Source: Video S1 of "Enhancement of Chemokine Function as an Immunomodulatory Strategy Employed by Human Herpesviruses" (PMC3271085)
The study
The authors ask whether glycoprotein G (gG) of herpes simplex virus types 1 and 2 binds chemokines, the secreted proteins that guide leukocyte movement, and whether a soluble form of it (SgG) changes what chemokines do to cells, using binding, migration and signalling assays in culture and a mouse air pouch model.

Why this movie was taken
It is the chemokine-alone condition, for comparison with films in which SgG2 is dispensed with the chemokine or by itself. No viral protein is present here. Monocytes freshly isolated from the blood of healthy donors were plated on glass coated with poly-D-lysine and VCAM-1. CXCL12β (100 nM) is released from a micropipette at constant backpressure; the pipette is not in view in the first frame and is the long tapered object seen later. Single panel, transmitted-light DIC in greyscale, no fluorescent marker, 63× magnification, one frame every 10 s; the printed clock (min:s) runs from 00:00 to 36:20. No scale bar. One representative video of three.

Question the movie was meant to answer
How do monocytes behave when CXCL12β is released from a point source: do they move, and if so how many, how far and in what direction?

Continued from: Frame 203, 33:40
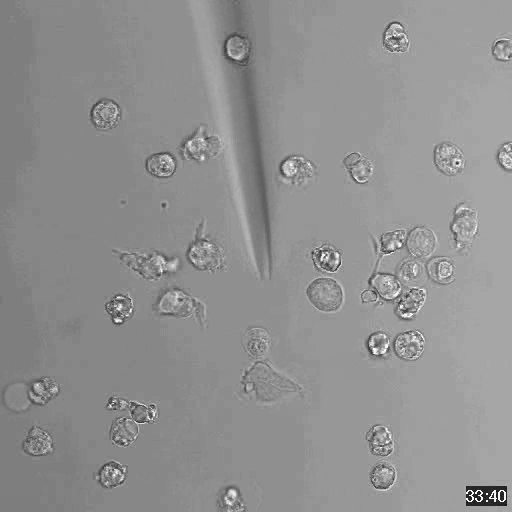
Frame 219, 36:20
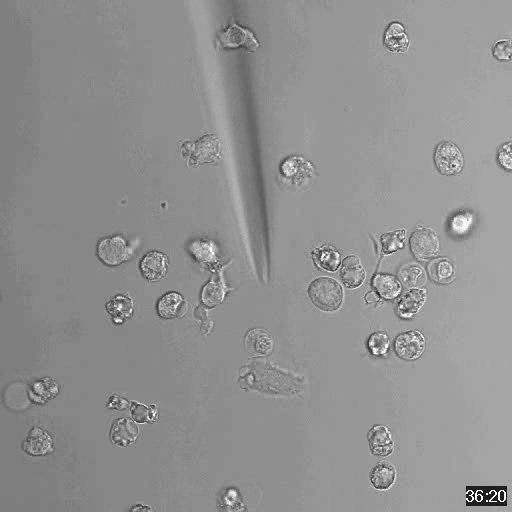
With the source still, steering recovers in one monocyte while two others lose ground. The long-armed cell moves its body past its anchored tail between 35:00 and 35:30, so the tail becomes its rear, then points thin arms at the tip. It gains about a diameter, probably by Rac-driven protrusion followed by myosin II contraction; its wrong turn was temporary.

The middle cell advances about half a diameter by 35:00, then retracts, ending bright and blurred, probably lifted, and apparently touching the long-armed cell. The left-hand cell's front collapses by 35:30 and its body recoils onto its tail, about one diameter backward and away from the source, suggesting weak front adhesion.

Beside the upper shaft, a round cell spreads without approaching the tip. A far-right cell rounds and lifts. Round cells drift three to five diameters downward, one into the long-armed cell's former place.

Overall, CXCL12β attracts a responsive minority, intermittently and mostly over one or two diameters, though one cell made its way back to the mouth after being thrown several diameters off; most cells never clearly crawl.

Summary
Monocytes held on VCAM-1 and poly-D-lysine respond to CXCL12β; in other work monocyte chemotaxis to CXCL12 needs CXCR4 (PMC4670914). Its signalling probably biases Rac-driven protrusion toward the source, while myosin II retracts the rear and α4β1 supplies traction. At 00:00 most cells were round, though a few were already polarized. By 09:50 several near the pipette had tip-facing fronts and rear knobs. One of them reached the mouth by 13:00, was torn off by 13:10 and landed about five diameters away. That same cell crawled back almost straight toward the source, nearly touched the mouth at 27:10–27:30 (as the long-armed cell), was displaced two diameters at 28:20 and returned by 31:40. After source shifts at 17:10 and by 18:00, the left-hand cell re-aimed, released its tail, reached the tip by 21:50 and left the glass stuck to it from 23:20. When the source moved left, a smooth cell built a tipward front by 25:10 and another reversed polarity by 25:40. Fronts collapsed at 31:50 when the source moved; later recovery was uneven. Most cells stayed round, stationary or drifting.

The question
Partly answered. Some monocytes do move toward CXCL12β: about five of the 30 to 40 in view clearly protruded or crawled tipward, with one or two weaker cases. Several apparent responders at different times are one cell. Typical net gains were half a diameter to two diameters, with stalls, detours and retreats; the thrown cell regained about three and a half diameters between 13:30 and 27:10. The strongest evidence for direction is steering after the source moved (17:10–21:50, 24:50–25:40) and that cell's repeated returns against drift. In the companion film with SgG2 alone, cells also ruffle and elongate for an hour, but none was seen to reach the mouth, so a pipette by itself does not obviously draw cells; that film is not a buffer control and its source was not moved. The fraction is approximate, because cells drift, leave and are hard to re-identify. With almost no recording before the pipette arrived, no buffer-only pipette and no scale bar, this film cannot separate chemotaxis fully from basal motility, flow or mechanical effects, or give distances in micrometres.

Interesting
1. Adhesion may limit staying at the source more than sensing limits arrival. One cell was thrown off twice (13:10, 28:20), and another left stuck to the pipette (23:20–24:20); capture on the tip also occurs in the film with chemokine plus SgG2. Outflow, sticking and fading integrin adhesion are all possible; in T cells CXCL12's effect on α4β1 fades within minutes (PMC5076515). Round cells stationary for over 20 minutes were swept aside by the glass at 24:10, so staying still need not mean firm adhesion. Vary VCAM-1 density and backpressure, block α4β1, and use a passivated buffer-only pipette.

2. Polarity is quickly rewritten but fallible. A smooth cell built a front within tens of seconds (25:00–25:40), yet the long-armed cell spread away from a nearby tip (33:20) before correcting (36:20). In neutrophil-like cells, weakly polarized cells reorient while strong rears resist new input (PMC8595366), which could fit both; contact or local flow could also override the gradient. I am fairly sure of the shape changes, less of the cause. Image Rac and myosin reporters with a fluorescent dye tracing the gradient.

3. The flattened cell below the source ruffled and respread for 36 minutes without leaving. It may be overly adherent, differentiating toward a macrophage, or low in CXCR4. Its immobility is clear, the explanation a guess. Stain CXCR4, CD14 and CD16 after imaging, and test CXCR4 blockade.

